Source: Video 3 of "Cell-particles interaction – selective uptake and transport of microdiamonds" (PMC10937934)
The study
The authors add diamond microparticles or latex beads to cultured mouse embryonic fibroblasts (MEF 3T3), follow the cells and particles by live imaging and in fixed, stained samples, and examine the part played by the cytoskeleton and two myosin motor proteins.

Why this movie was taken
It belongs to the part that follows microdiamonds in relation to the actin cytoskeleton, in cells without a myosin inhibitor. The cell is transfected with EGFP–F-tractin (green), which labels actin filaments. Red is the fluorescence of nitrogen-vacancy microdiamonds, nominally about 1 µm across, given at 5 µg/mL; overlap of red and green looks yellow. Single panel, live fluorescence microscopy with a 40× oil objective, at 37 °C and 5% CO2. Images were taken every 5 min for 3 h; the printed clock runs from 0 to 180 minutes. How clock zero relates to the moment of adding particles is not stated exactly. Scale bar 5 µm.

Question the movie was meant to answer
Where are the microdiamonds relative to the cell and its actin filaments over three hours, and do their positions change?

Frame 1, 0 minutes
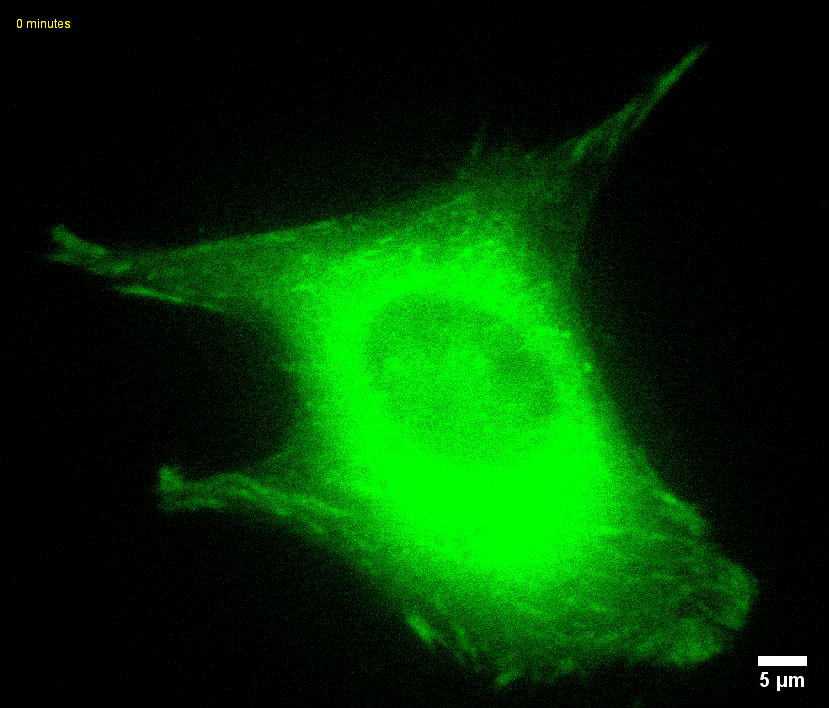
This is a single mouse embryonic fibroblast, a crawling, mechanically active cell whose shape depends on actin. In fibroblasts generally, branched actin pushes out lamellae and ruffles, bundled filaments pulled by myosin span between adhesions, and a thin cortex lies beneath the membrane. A micrometre-sized particle that lands on such a cell may stay on the surface, ride the cortex, or be engulfed by actin-driven membrane and moved inward, often toward the nucleus. The experiment follows microdiamonds against F-tractin, with myosin uninhibited, to see which of these positions they take and whether they shift.

At clock zero the fibroblast is well spread and multipolar. It anchors three tapering arms, with bundles along their edges that suggest tension across the concave margins between them. A broader lamella opposite the long thin arm carries short peripheral bundles and a curled, possibly ruffling edge, so it is the likeliest protrusive front, though one frame cannot show direction. The strong signal around the oval nucleus probably comes from cell thickness and unbound reporter as well as filaments, and its saturation hides actin structure there. No microdiamond is evident on or beside the cell, so none has clearly arrived in this focal plane; one above it could be missed.

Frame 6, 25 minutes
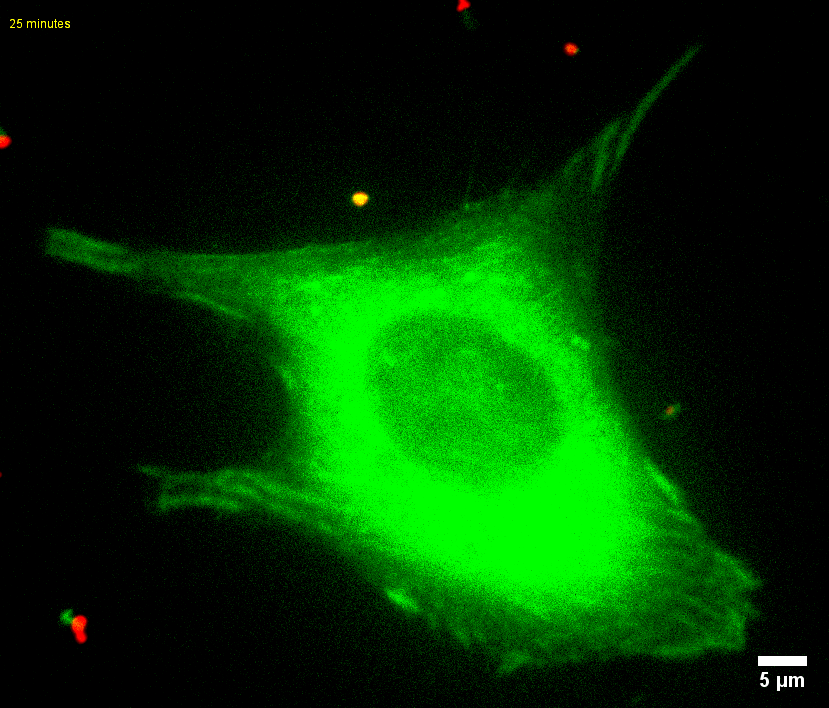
The microdiamonds have now reached the focal plane, but the fibroblast has not clearly captured any. They first appear at 20 minutes, and by 25 minutes their arrangement has changed. A large one beside the tip of the lower left arm is gone five minutes later, so that proximity did not become lasting attachment. They are probably still settling or drifting in the medium. Green signal on particles outside the cell is unlikely to be actin: offset pairs suggest diamonds visible in both channels that moved between exposures, so yellow alone does not show an actin coat.

Meanwhile the cell remodels in place. The broad lamella loses its curled edge and becomes more angular, with clearer bundles but little net advance, perhaps as ruffling gives way to tension. The lower left arm frays into two prongs, and the upper left margin draws inward, consistent with contractile pull between anchored tips. This remodelling began before particles appeared, so they need not have triggered it.

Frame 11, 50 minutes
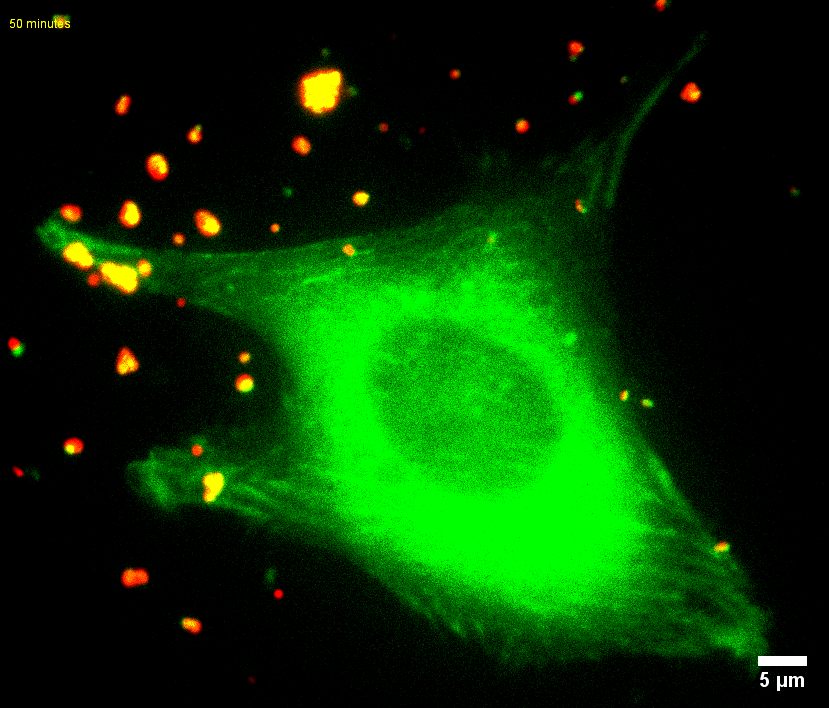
The fibroblast has now captured microdiamonds, mainly on its two left arms, and is moving them along its surface or cortex. A cluster meets the upper left arm near its tip at 35 minutes, crosses to the opposite margin and shifts somewhat inward by 45, then stalls; a second is drawn onto the arm behind it. On the lower left arm, a particle stays near the tip from 35 to 40 minutes, then moves about 3.5 µm inward over ten minutes. Several diamonds beside the cell hold still meanwhile, so drift cannot explain this. The pace, roughly 0.35 µm per minute, lies within the slow actin flow reported for the lamellum of cultured cells, 0.05–2.5 µm per minute (PMC2535565), and is well below the 2.8 µm per minute of beads on 3T3 lamellipodia (PMC5299216). Coupling to slow rearward-flowing actin therefore fits, perhaps with myosin pull.

The lower left arm's prongs fill into a ruffling fan ahead of its particle, so protrusion accompanies inward transport there. The broad lamella narrows to an actin-rich corner and holds a diamond on its margin from 45 minutes. No diamond has reached the nucleus, and neither an actin cup nor internalisation can be distinguished from surface riding in this view.

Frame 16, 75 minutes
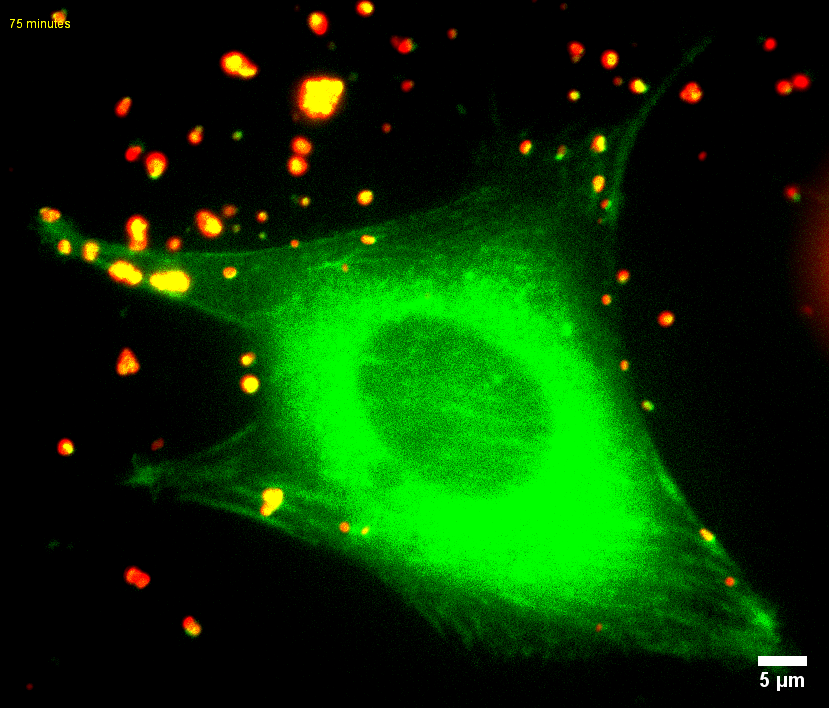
The fibroblast keeps conveying captured microdiamonds inward, now in trains along its arms. On the upper left arm the cluster stays stalled until about 55 minutes, then restarts, and its leading group moves roughly 5 µm toward the cell body by 75 minutes, with the second following. A smaller diamond, apparently the same one throughout, runs ahead, fastest around 60–65 minutes, then stops short of the perinuclear zone. The lower left diamond moves about 6 µm, more slowly than before, sliding between two F-tractin bundles and parallel to them. Such a path would fit transport along actin filaments, though in a narrow arm any inward route runs nearly parallel to the bundles. Neighbouring diamonds off the cell barely shift, so active transport, probably by rearward-flowing cortical actin with myosin pull, still fits best.

The lower left fan collapses, flares briefly at 65 minutes and narrows again, yet its diamond keeps moving, so transport does not need a sustained fan. Diamonds also gather at the base of the upper right arm, and the one on the broad lamella's margin begins to slide bodyward. A faint F-tractin haze beside the leading cluster could be actin, but diamond glow could mimic it. Internalisation remains unresolved.

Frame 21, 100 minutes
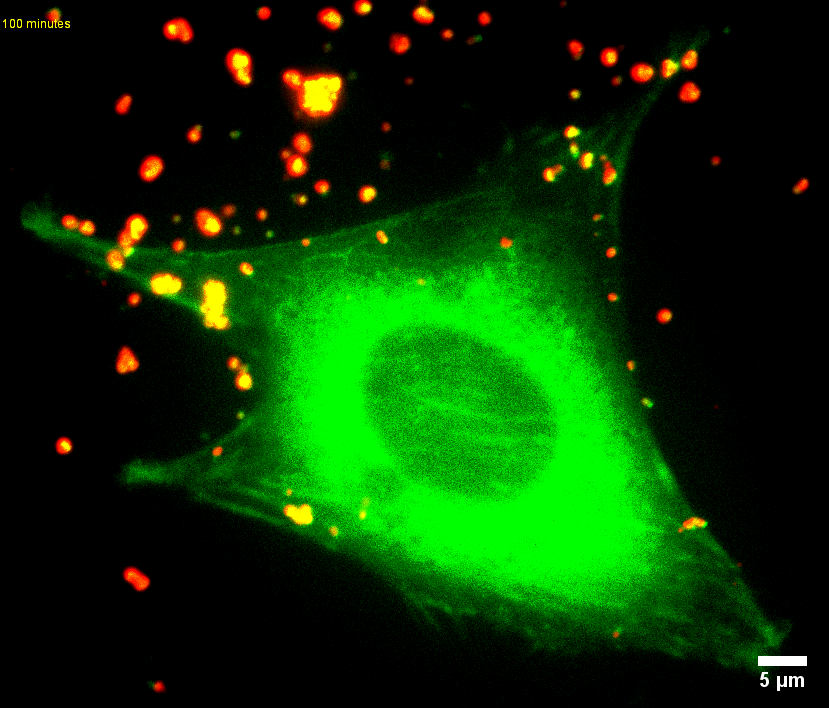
The fibroblast keeps drawing diamonds inward at a slower pace, and its upper left train bunches at the arm's base. The leading cluster moves about 5 µm (roughly 0.2 µm per minute) and the second about 4 µm, while the smaller diamond ahead creeps under 2 µm. By 95–100 minutes the leaders have joined newer diamonds at the lower margin and swung crosswise. Flow probably weakens where the arm widens into the body, though thicker cytoplasm or adhesion could also brake them.

The arm's tip extends about 2 µm around 85 minutes while its diamonds travel the opposite way, and off-cell neighbours stay put. This favours coupling to rearward-moving cortex over shortening of the arm. The lower left diamond advances about 3 µm, still parallel to the arm's bundles, as its fan flares and narrows again.

Parallel F-tractin fibres, already discernible across the nucleus by 60–75 minutes, stand out further. Saturation over the nucleus has been receding, so part of the gain is probably unmasking rather than new assembly; they could be an actin cap, or basal stress fibres beneath. The large clusters remain outside the perinuclear zone, although small diamonds now overlie its lower left edge, and uptake is still unresolved.

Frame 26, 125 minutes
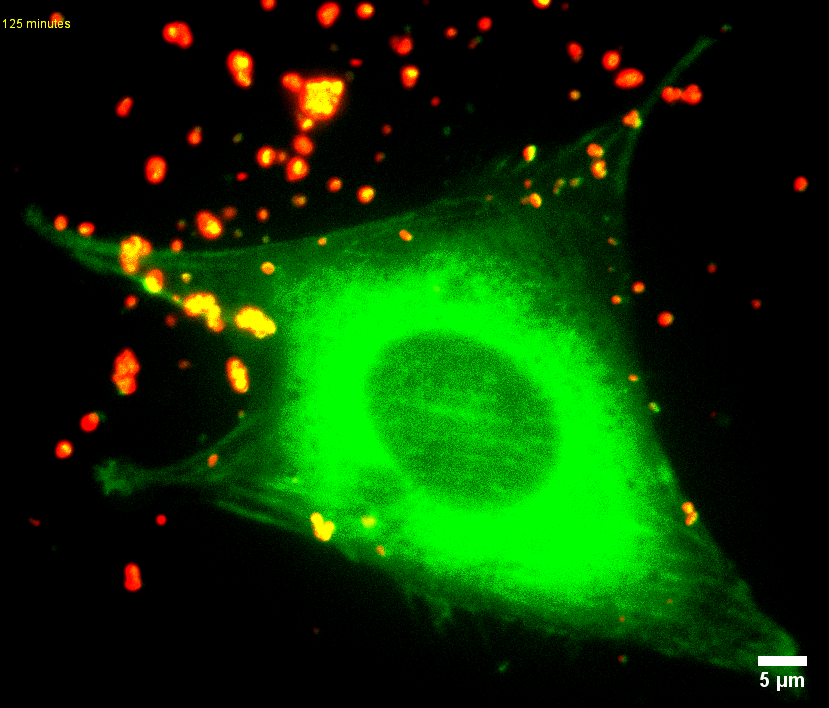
The fibroblast keeps hauling its diamonds inward, and those that bunched at the base of the upper left arm did not stall. The leading and second clusters each move another 4–5 µm at about 0.2 µm per minute. The leaders now reach the edge of the perinuclear zone, so any braking by the wider cytoplasm is only partial. At 125 minutes a lagging lobe separates from the leaders and joins the second cluster, suggesting loosely held particles gripped by differently moving patches of cortex rather than one shared compartment. Behind them, newer diamonds cross the arm from its upper margin, repeating the first cluster's route.

The upper right arm does the same: one diamond travels about 6–7 µm toward the body, fastest in the first ten minutes, while off-cell neighbours barely shift. The lower left tip meanwhile extends about 3 µm as its diamond moves a similar distance inward. Opposite movement on another arm strengthens the case for rearward cortical flow over arm shortening. Uptake remains unresolved.

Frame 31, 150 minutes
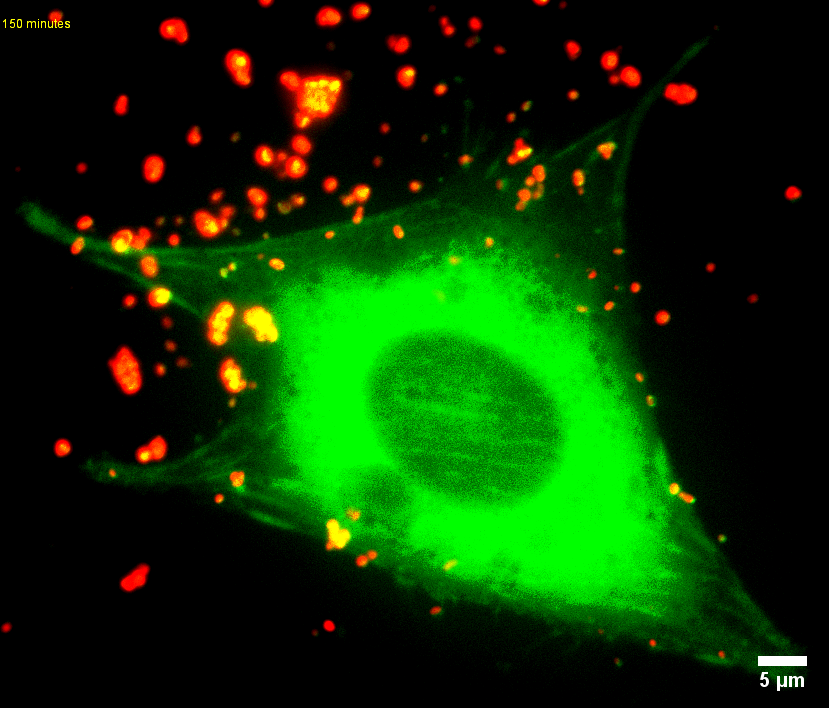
The fibroblast still feeds diamonds inward, but its front-runners have nearly stopped at the edge of the perinuclear zone, so the braking I called only partial now looks strong. The leading cluster on the upper left arm advances less than 1 µm, whereas it covered 4–5 µm in the previous interval. The second cluster moves about 2 µm, turns more upright and closes on it. Thicker cytoplasm, organelle crowding or weaker cortical flow there could each cause this queue.

Transport elsewhere persists, so the cell has not lost motility generally. On the upper right arm one diamond travels steadily about 4 µm bodyward while the off-cell pair beside it stays put. It sits at the inner end of an F-tractin bundle that points along its path, the clearest sign so far that actin lines a route. Farther out on the upper left arm, a cluster spanning the upper margin separates by about 145 minutes. One part stays at the margin while the other, in mid-arm, moves about 2 µm bodyward, again suggesting loosely held particles.

The lower left fan collapses to a narrow tip. Near its diamonds, a rounded, F-tractin-poor area sharpens, possibly a vacuole, and small F-tractin-poor spots multiply in the surrounding cytoplasm; no large cluster lies clearly within the rounded area. Uptake remains unresolved.

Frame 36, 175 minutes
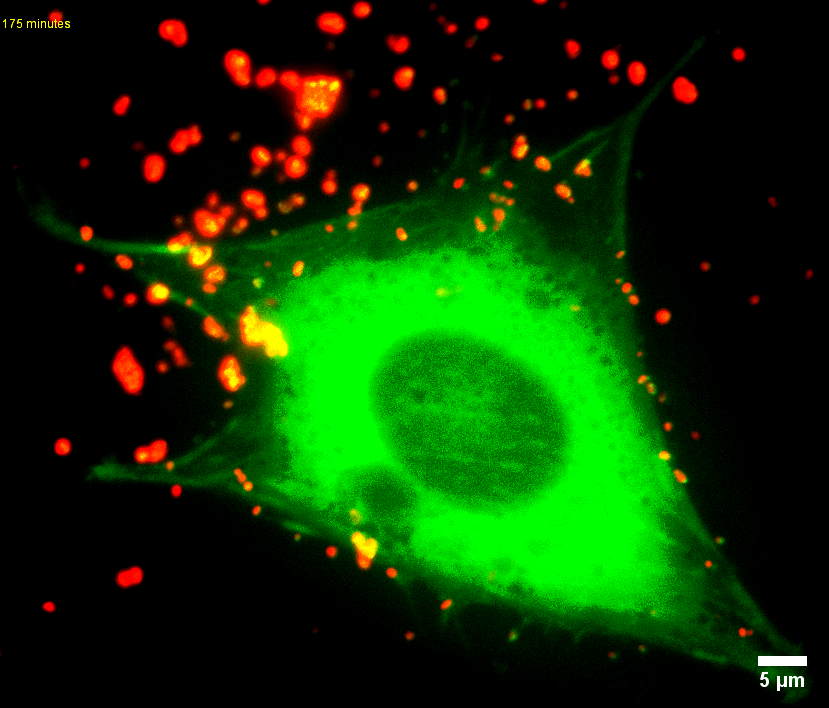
The fibroblast is still delivering diamonds to a queue it barely advances. On the upper left arm, the second cluster moves about 3 µm and packs against leaders that gain only about 1.5 µm, forming one mass at the perinuclear edge by 170–175 minutes. A lobe drops off behind it, so this looks like crowding of separate particles rather than fusion of compartments. Farther out, the cluster left at the upper margin travels about 8 µm bodyward at roughly 0.3 µm per minute. It catches the mid-arm part ahead of it at 160–170 minutes, then the two separate again. Transport thus persists in the thin arm, and slowing is local to the thick cell body.

Transport is also patchy: one diamond at the arm's lower margin and a cluster on the concave edge stay put as others pass, perhaps held by substrate contact or slower cortex. The lower left cluster slides about 3 µm along the margin, skirting the possible vacuole rather than entering it. Fine spikes along the lower edge could be filopodia or retraction fibres. Uptake remains unresolved.

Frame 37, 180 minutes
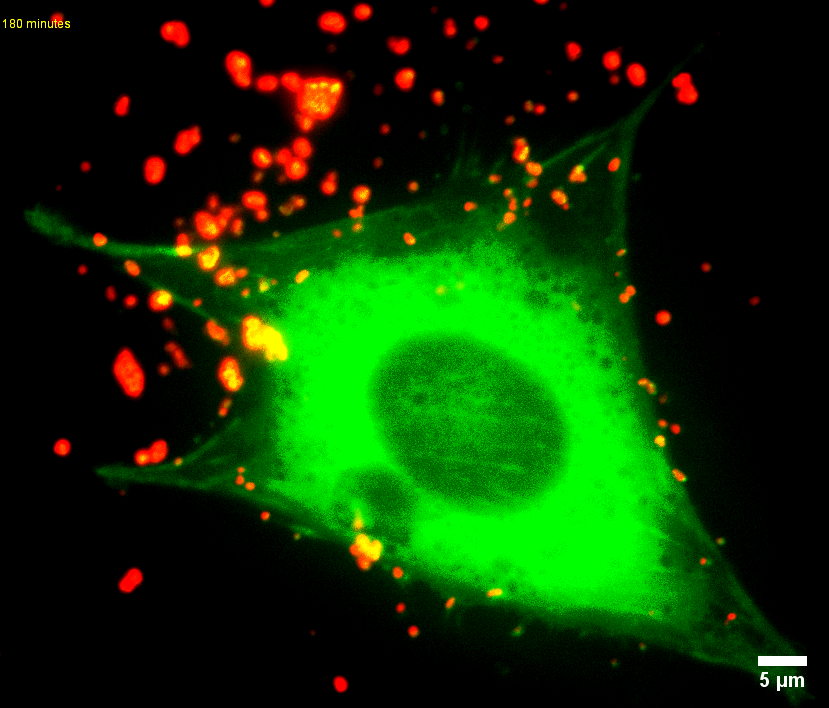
The fibroblast ends the recording as it has worked since capture, still drawing diamonds inward along its thin arms while the queue at the cell body holds. On the upper left arm several trailing diamonds move roughly 1 µm bodyward in five minutes, about the earlier pace. The front of the packed mass stays put as its rear closes up slightly, which supports local braking. The concave-edge cluster still does not move.

Both left arms lose a little reach: the upper one's faint distal extension, a hooked process present five minutes earlier, is gone, leaving a blunt F-tractin-rich tip, and the lower tip withdraws about 1 µm. A new diamond appears on the upper right arm, so supply continues.

Beside the possible vacuole, an F-tractin streak adjoins a small diamond. It could be local actin, or diamond signal offset by movement between exposures. Over three hours, then, the largest upper left clusters packed together at the perinuclear edge, while many smaller diamonds still lie along the arms and at the base of the upper right one. Whether any were internalised remains unresolved.

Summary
A spread, multipolar fibroblast gathers microdiamonds along its thin arms and carries them toward its thick body. At 0 minutes no diamond is visible in the focal plane. Diamonds appear by 20 minutes, and the cell captures clusters on its two left arms from about 35 minutes. From 50 to 180 minutes the leading upper left cluster travels roughly 15 µm inward, mostly at 0.2–0.25 µm per minute before it slows. The lower left cluster covers about 17 µm, starting near 0.35 µm per minute. A diamond on the broad lamella's margin creeps 8–9 µm bodyward, so inward movement is not confined to the arms. Arm tips hold or extend while diamonds move the other way, and many off-cell diamonds stay put, so the cell is probably coupling particles to rearward-flowing cortical actin, perhaps with myosin pull. The rates fall within actin flow reported for the lamellum (PMC2535565) and are far slower than bead transport on 3T3 lamellipodia (PMC5299216). Neither flow nor myosin was measured. From about 125 minutes the leaders slow at the edge of the bright perinuclear zone. The next cluster catches up by 170–175 minutes, while diamonds farther out keep moving. Meanwhile the broad lamella, with its curled edge, narrows to a pointed corner.

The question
The movie answers this partly. Positions clearly change: on the upper left arm, clusters near the tip at 50 minutes reach the arm's base by 100, the edge of the perinuclear zone by 125–150, and form one packed mass there at 180. The lower left cluster also moves inward. Other diamonds stay off the cell, and a cluster at the concave left edge hardly moves. No large cluster reaches the nucleus, though a few small diamonds overlie the perinuclear zone. Diamonds follow F-tractin bundles in places: the lower left cluster slides parallel to the two bundles flanking it, and an upper right diamond moves bodyward at the inner end of an aligned bundle. This fits transport along actin, although narrow arms align bundles and paths anyway. Overlap of the two signals says less: off-cell diamonds also show F-tractin-channel signal, which fades over the recording on and off the cell, so overlap does not prove an actin coat. Surface riding and internalisation cannot be separated without depth information.

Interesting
First, clusters slow at the edge of the perinuclear zone (125–180 minutes) while outer diamonds continue. The cell may have weaker cortical flow there, or organelles or thickness may block passage. I am fairly sure of the slowing, not its cause. Tracking F-actin speckles and diamonds in three dimensions would test this.

Second, a rounded, F-tractin-poor area, faint from about 60 minutes, sharpens beside the nucleus between 100 and 180 minutes; by then it is about 8 µm wide with a darker core near 5 µm. Small dark spots multiply in the surrounding cytoplasm over the same period. These could be vacuoles or macropinosomes, induced by particles or light stress, though the large area could be a nuclear lobe. Confidence in identity is low. DNA stain, dextran, a membrane marker and particle-free controls would distinguish these.

Third, parallel fibres across the nucleus become discernible by 60–75 minutes and clear by 100, after the lamella has begun to narrow. The cell may be shifting from protrusion to contractile actin, but saturated signal over the nucleus recedes over the same period, which could simply unmask existing fibres. Brightness is also equalised between frames, so absolute F-tractin levels cannot be compared. Confidence is low. Z-stacks would separate cap from basal fibres, and traction microscopy with and without particles would test contractility.

